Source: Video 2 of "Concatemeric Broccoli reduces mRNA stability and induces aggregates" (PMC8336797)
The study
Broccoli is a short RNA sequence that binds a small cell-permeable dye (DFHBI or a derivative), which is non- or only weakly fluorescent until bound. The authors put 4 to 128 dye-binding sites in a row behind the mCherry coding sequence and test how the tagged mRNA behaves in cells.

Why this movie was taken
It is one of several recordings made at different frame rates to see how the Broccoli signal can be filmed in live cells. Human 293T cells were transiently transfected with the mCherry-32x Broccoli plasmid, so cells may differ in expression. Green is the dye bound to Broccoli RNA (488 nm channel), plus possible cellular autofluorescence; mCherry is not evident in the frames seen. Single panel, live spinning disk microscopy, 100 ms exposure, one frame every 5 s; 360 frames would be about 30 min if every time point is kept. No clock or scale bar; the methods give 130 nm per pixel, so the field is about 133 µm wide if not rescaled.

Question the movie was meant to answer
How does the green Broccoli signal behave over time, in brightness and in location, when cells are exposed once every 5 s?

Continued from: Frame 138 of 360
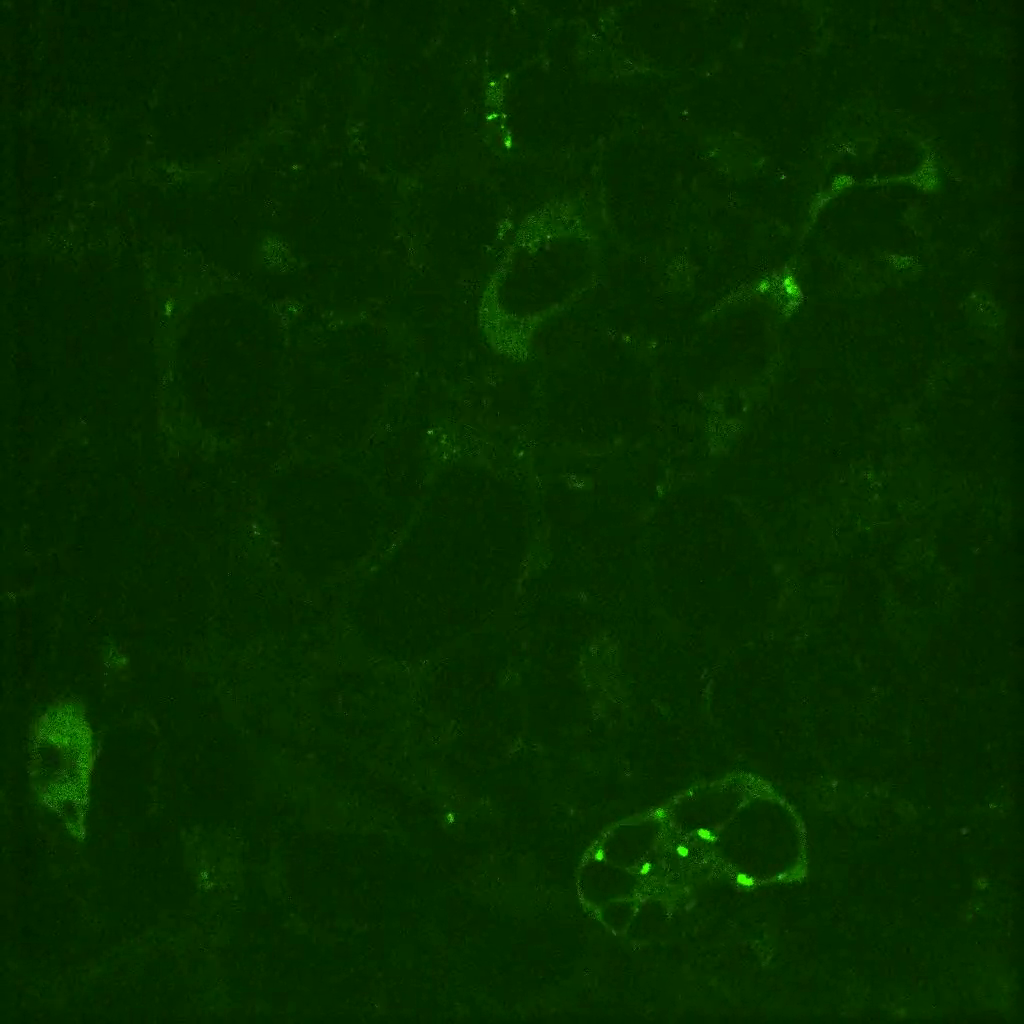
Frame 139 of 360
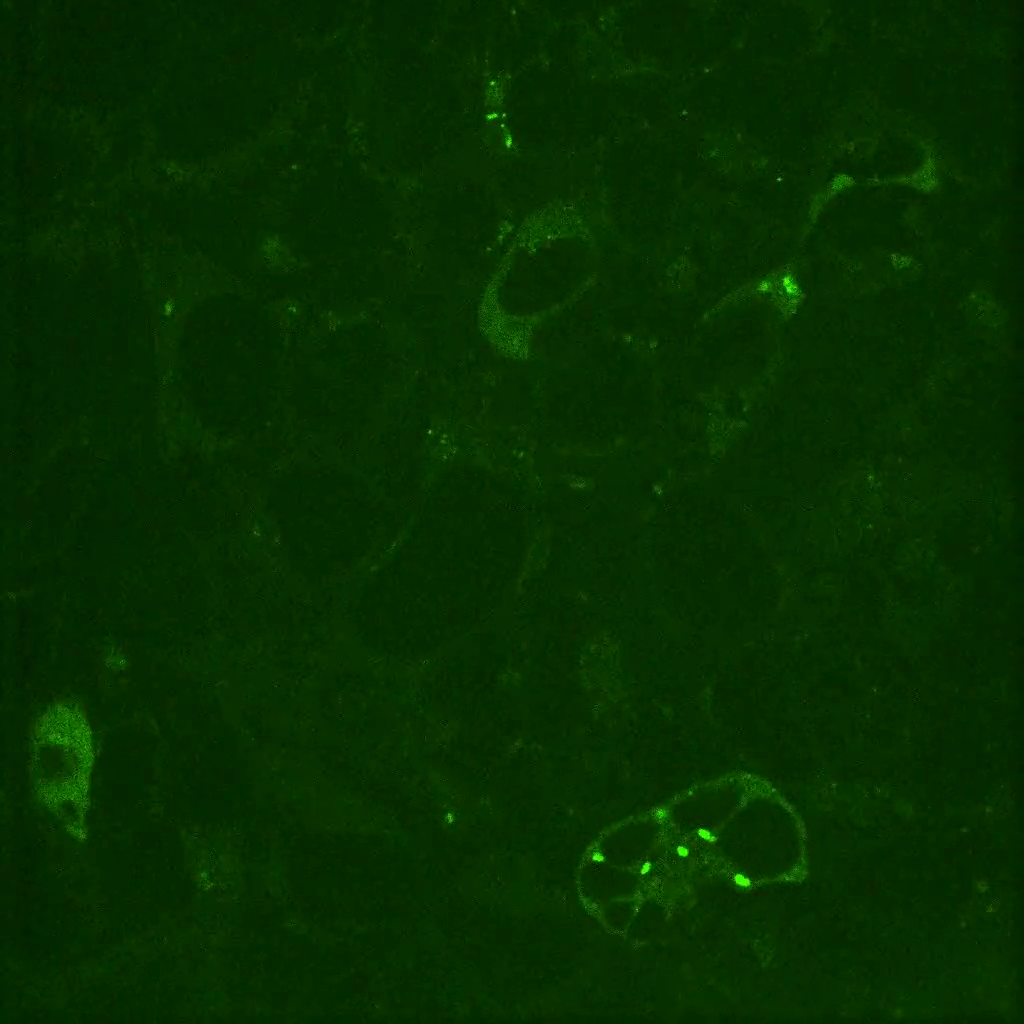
The cells barely change over these 5 s. The vacuolated cell holds its compartments and the boundary around its largest vacuole, and its foci shift by no more than a few tenths of a micrometre. The left rim focus seems to turn slightly in place, as a body wedged in thin cytoplasm between vacuole and membrane might, though a change this small could be noise. Micrometre-sized bodies that stay put from one exposure to the next, yet rearrange over minutes, are probably carried by the slow remodelling of the cytoplasm around them.

The spindle-shaped cell keeps its two dark spaces and the labelled cytoplasm between them. The elongated cell shows no clear loss of diffuse signal, so one more exposure costs little detectable fluorescence. In the chain above it, small spots again differ slightly in sharpness and spacing, consistent with vesicles or granules jostling, but too subtle to identify them as RNA.

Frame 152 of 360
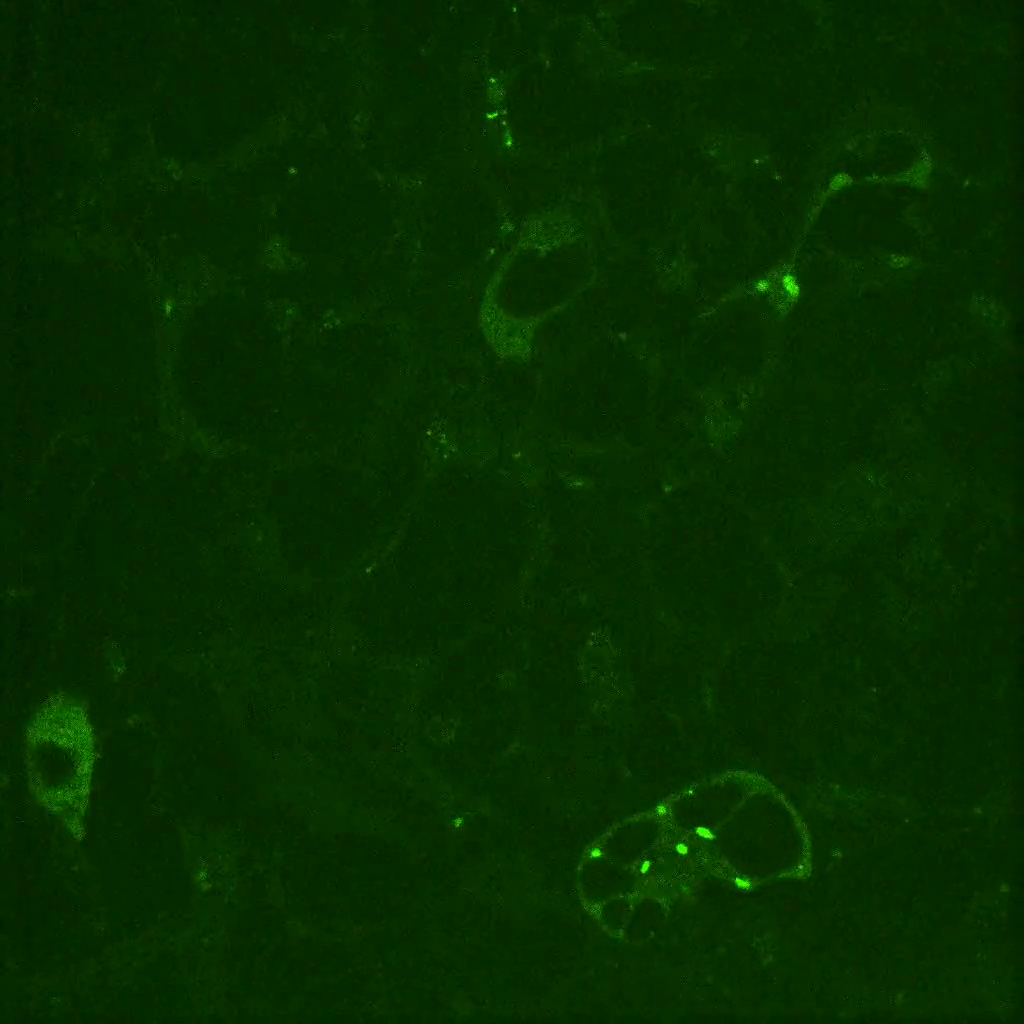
The cytoplasm keeps reshaping around its vacuoles while much of the diffuse signal persists. Over these 65 s, the spindle-shaped cell loses the smaller of its two dark spaces, leaving at most a faint trace, as the larger becomes rounder and better defined. Fusion is possible, but no contact between the two spaces is seen, so one moving out of the focal plane explains it as well.

In the vacuolated cell, small compartments at the lower edge become better outlined and the far rim bulges slightly outward. The large focus beside the biggest vacuole stays bright and only shrinks slightly at the end, while the inner foci remain bright. So small a change could be a body tilting and does not show dispersal.

The isolated spot between the two cells drifts a little over 1 µm in a fairly consistent direction. This is slow for sustained motor transport measured elsewhere, and probably reflects a vesicle carried by surrounding cytoplasm. The same spot resisted continuous exposure in the companion recording, unlike the labelled cytoplasm, so it is probably autofluorescent rather than tagged RNA. The elongated cell appears slightly dimmer, but so does the nearly empty background, so this does not show dye loss.

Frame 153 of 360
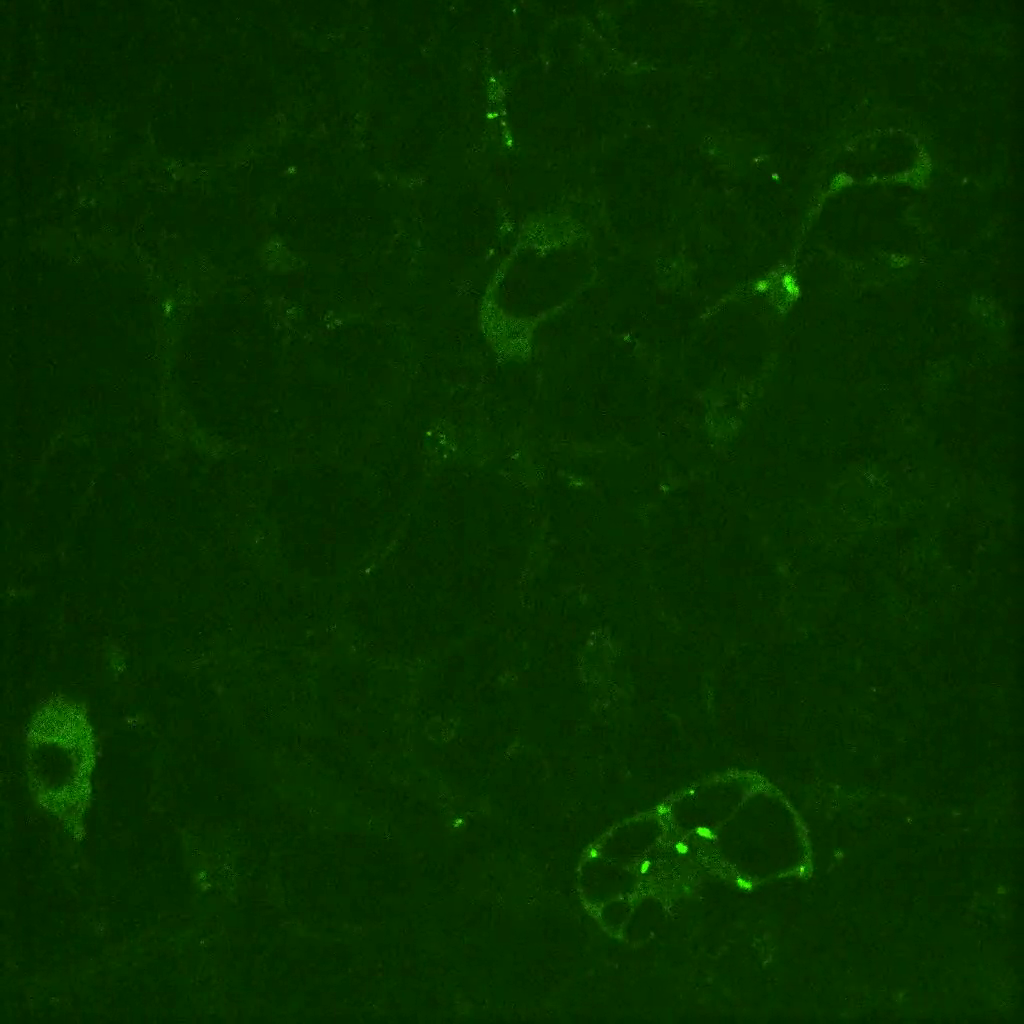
The cells hold their arrangement over these 5 s. The vacuolated cell keeps its compartments, the partition beside its largest vacuole and its inner foci, and the spindle-shaped cell keeps a single, well-outlined dark space. Diffuse signal in these two cells and the elongated cell shows no clear drop, so one more exposure again costs little detectable fluorescence.

Only small bodies differ. In the vacuolated cell, the focus at the far corner of the rim becomes slightly sharper while the one at the opposite end looks a little smaller. A compact spot beside the crescent-shaped cell also becomes more distinct. Such opposite, local changes would suit vesicles or granules shifting slightly through the focal plane, but they are close to frame-to-frame flicker and do not show RNA gathering or dispersing. The isolated spot between the spindle-shaped and vacuolated cells barely moves, so its earlier drift is too slow to register in one interval.

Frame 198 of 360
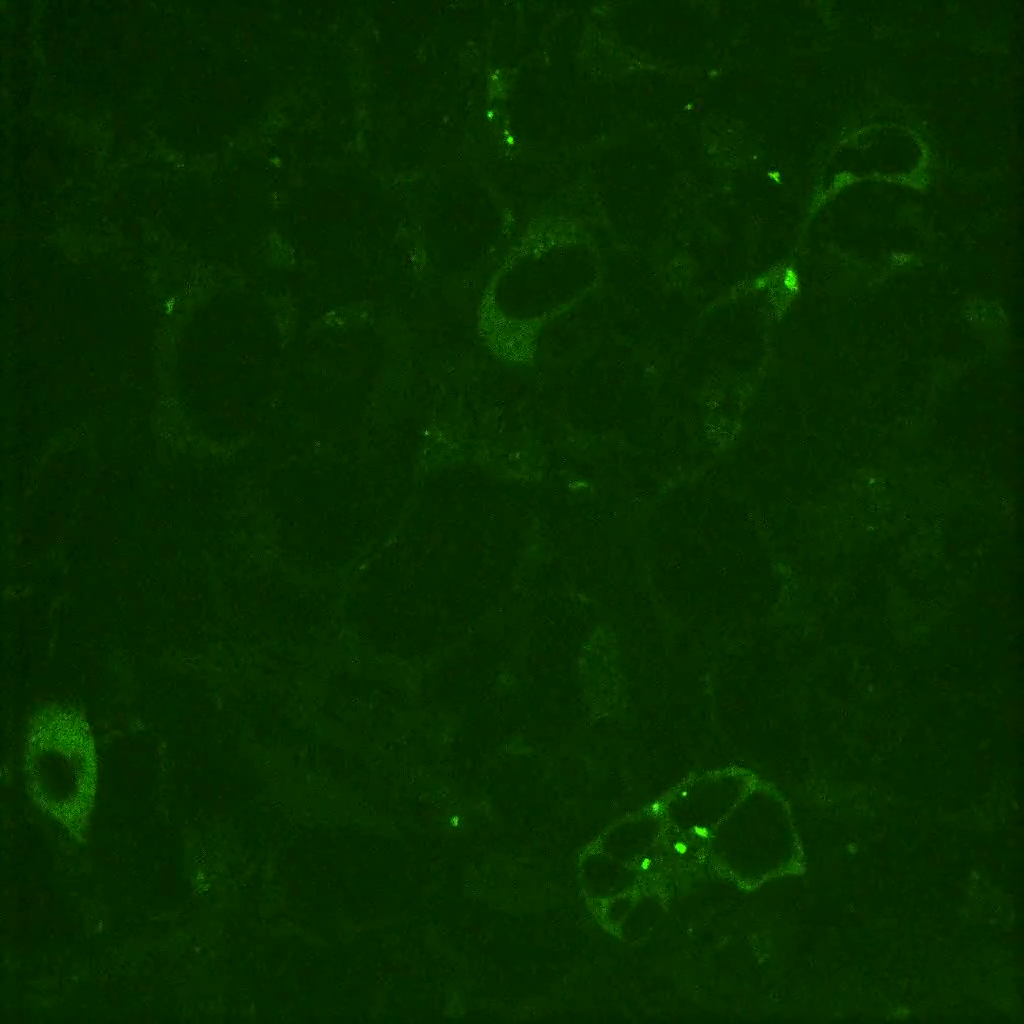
The vacuolated cell keeps moving bright bodies along its rim while its diffuse signal falls by about a tenth and the rim around its largest vacuole by about a third. The focus below that vacuole stays bright to about 40 s, is weak by 75 s, returns by 150 s, brightens further and is lost again by 225 s. The upper rim focus also weakens and recovers, while the left one fades and does not return. The three inner foci persist throughout, so reversible, local changes fit bodies crossing the focal plane better than RNA decay, bleaching or lasting dispersal. The largest vacuole's outer rim draws inward by about 1 µm and becomes angular late on, suggesting slow remodelling rather than collapse.

A compact body flickers into view beside the strand from the crescent-shaped cell at about 140 s and stays bright from about 190 s, as a mobile vesicle would. The spindle-shaped cell tapers more sharply around its single dark space, which again could be a vacuole or the nucleus. The neighbour's cluster loses its smaller foci but keeps one strong spot.

The elongated cell does not dim over these 45 exposures, which fits dye exchange. Its steadiness makes shared dye loss an unlikely cause of the thinning rim; part of that rim leaving focus is likelier.

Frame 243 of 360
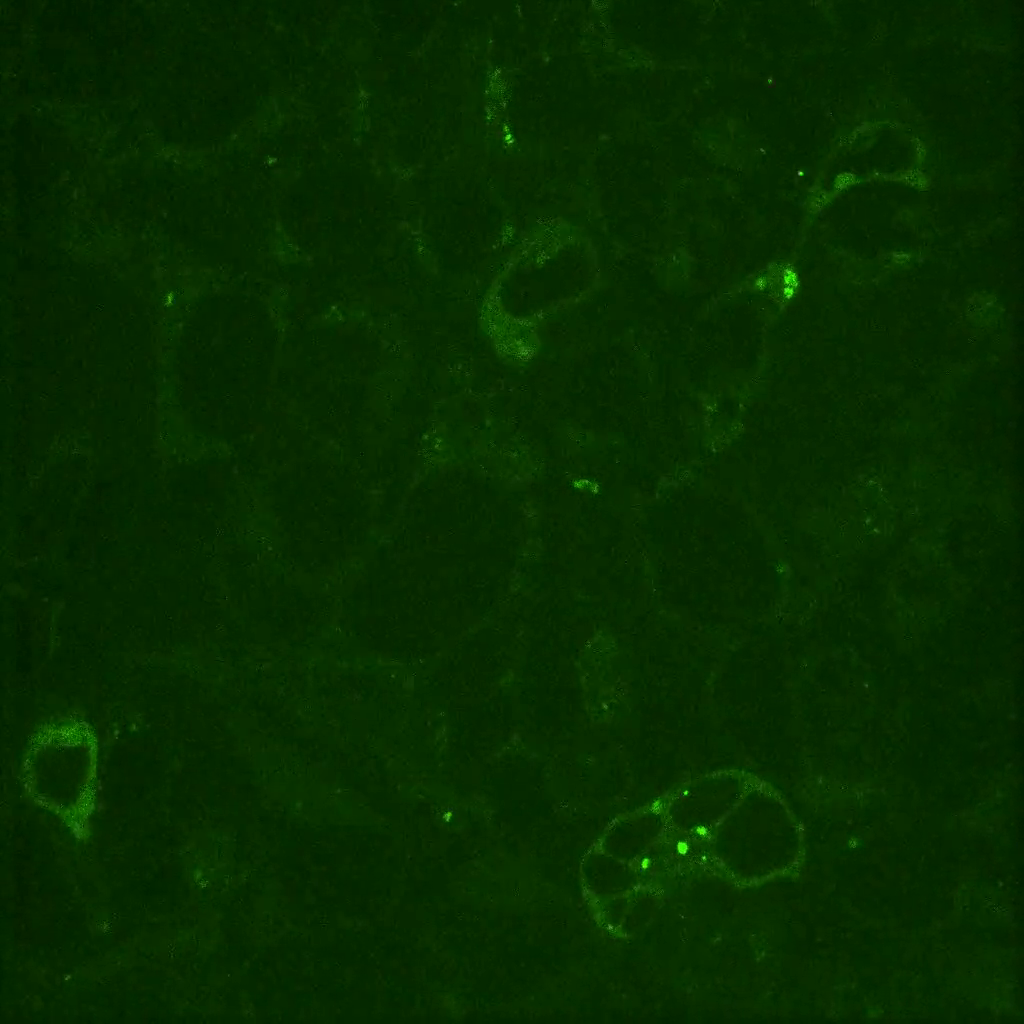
The spindle-shaped cell now has its cytoplasm pressed into a thinner ring around a larger dark space. The space grows from about 5.5 to 7.3 µm across, mostly between 60 and 140 s, and then changes little, while the area inside the cell's outline stays nearly the same. A swelling vacuole would do this, but so would a focal plane closer to the middle of a vacuole or the nucleus. Other cells change too: labelled cytoplasm indents the elongated cell's dark oval by about 150 s, and the vacuolated cell's rim looks thinner and smoother. A small drift in focus could therefore contribute.

The vacuolated cell's largest vacuole is rounded again, so its angular edge was temporary. Its three inner foci persist, and a smaller one appears beside them. The neighbour's strong spot resolves into several small spots, as a vesicle or granule cluster would when it loosens or rotates. The body beside the strand stays bright to about 135 s and then largely leaves view, while another compact body between two dim cells brightens from about 65 s and stays.

The elongated cell keeps its diffuse level, so the changes elsewhere are better explained by shape and focus than by shared dye loss.

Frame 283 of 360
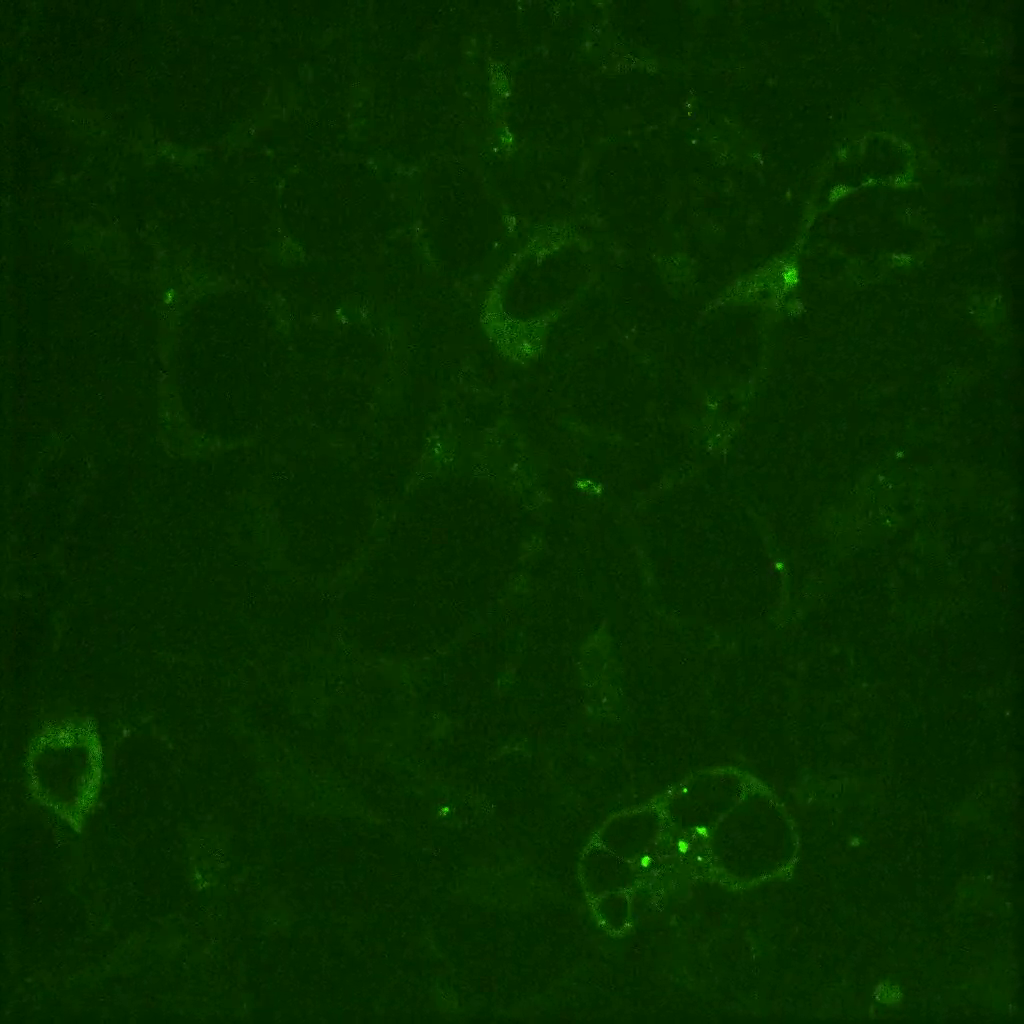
The cytoplasm around the neighbour's cluster spreads into this plane while its bright bodies draw together. A small labelled patch starts to widen by about 100 s and becomes a broad, tapering wedge by 165 s, as the separate spots merge into one compact focus. Its diffuse signal probably comes from cytoplasm extending or sliding into focus, since new transcription would not explain this shape change.

The strand from the crescent-shaped cell now runs without a break into the wedge, so the cluster I assigned to a neighbour may belong to the same cell. That cell's loop also narrows and dims, and its rounded swelling flattens, fitting cytoplasm redistributing along it, though no flow is visible.

The vacuolated cell keeps its inner foci, while a compartment at its lower end becomes a closed ring. A spot on a dim cell's edge brightens by about 60 s and persists. The elongated cell gains a focus near its lower tip that then weakens; its diffuse signal holds, so dye exchange still fits.

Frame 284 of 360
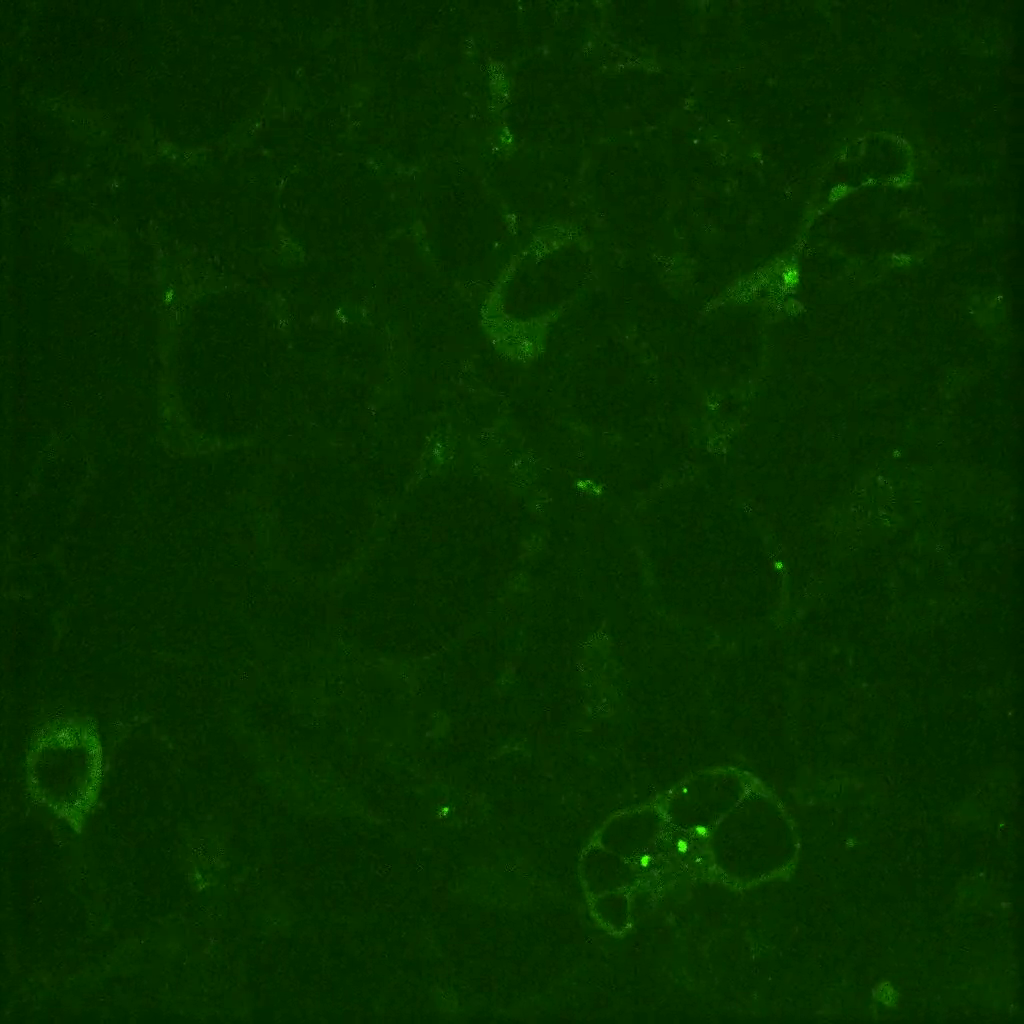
The cells hold their arrangement over these 5 s. The wedge of cytoplasm stays broad and still joins the strand from the crescent-shaped cell, so this connection lasts beyond a single exposure and modestly supports the two parts belonging to one cell. The compact focus in the wedge stays in place and looks only slightly softer, too small a change to show its contents dispersing.

The vacuolated cell keeps its three inner foci, its partitions and the closed compartment at its lower end, while the smaller body beside the inner foci dims. A faint isolated spot just outside this cell shifts by roughly half a micrometre and weakens, as a small vesicle or granule moving slightly out of focus would, though noise matters at this brightness.

Diffuse signal in the elongated and spindle-shaped cells shows no clear loss. After more than 280 exposures, one more still costs little detectable fluorescence, which fits bound dye being replaced between exposures.

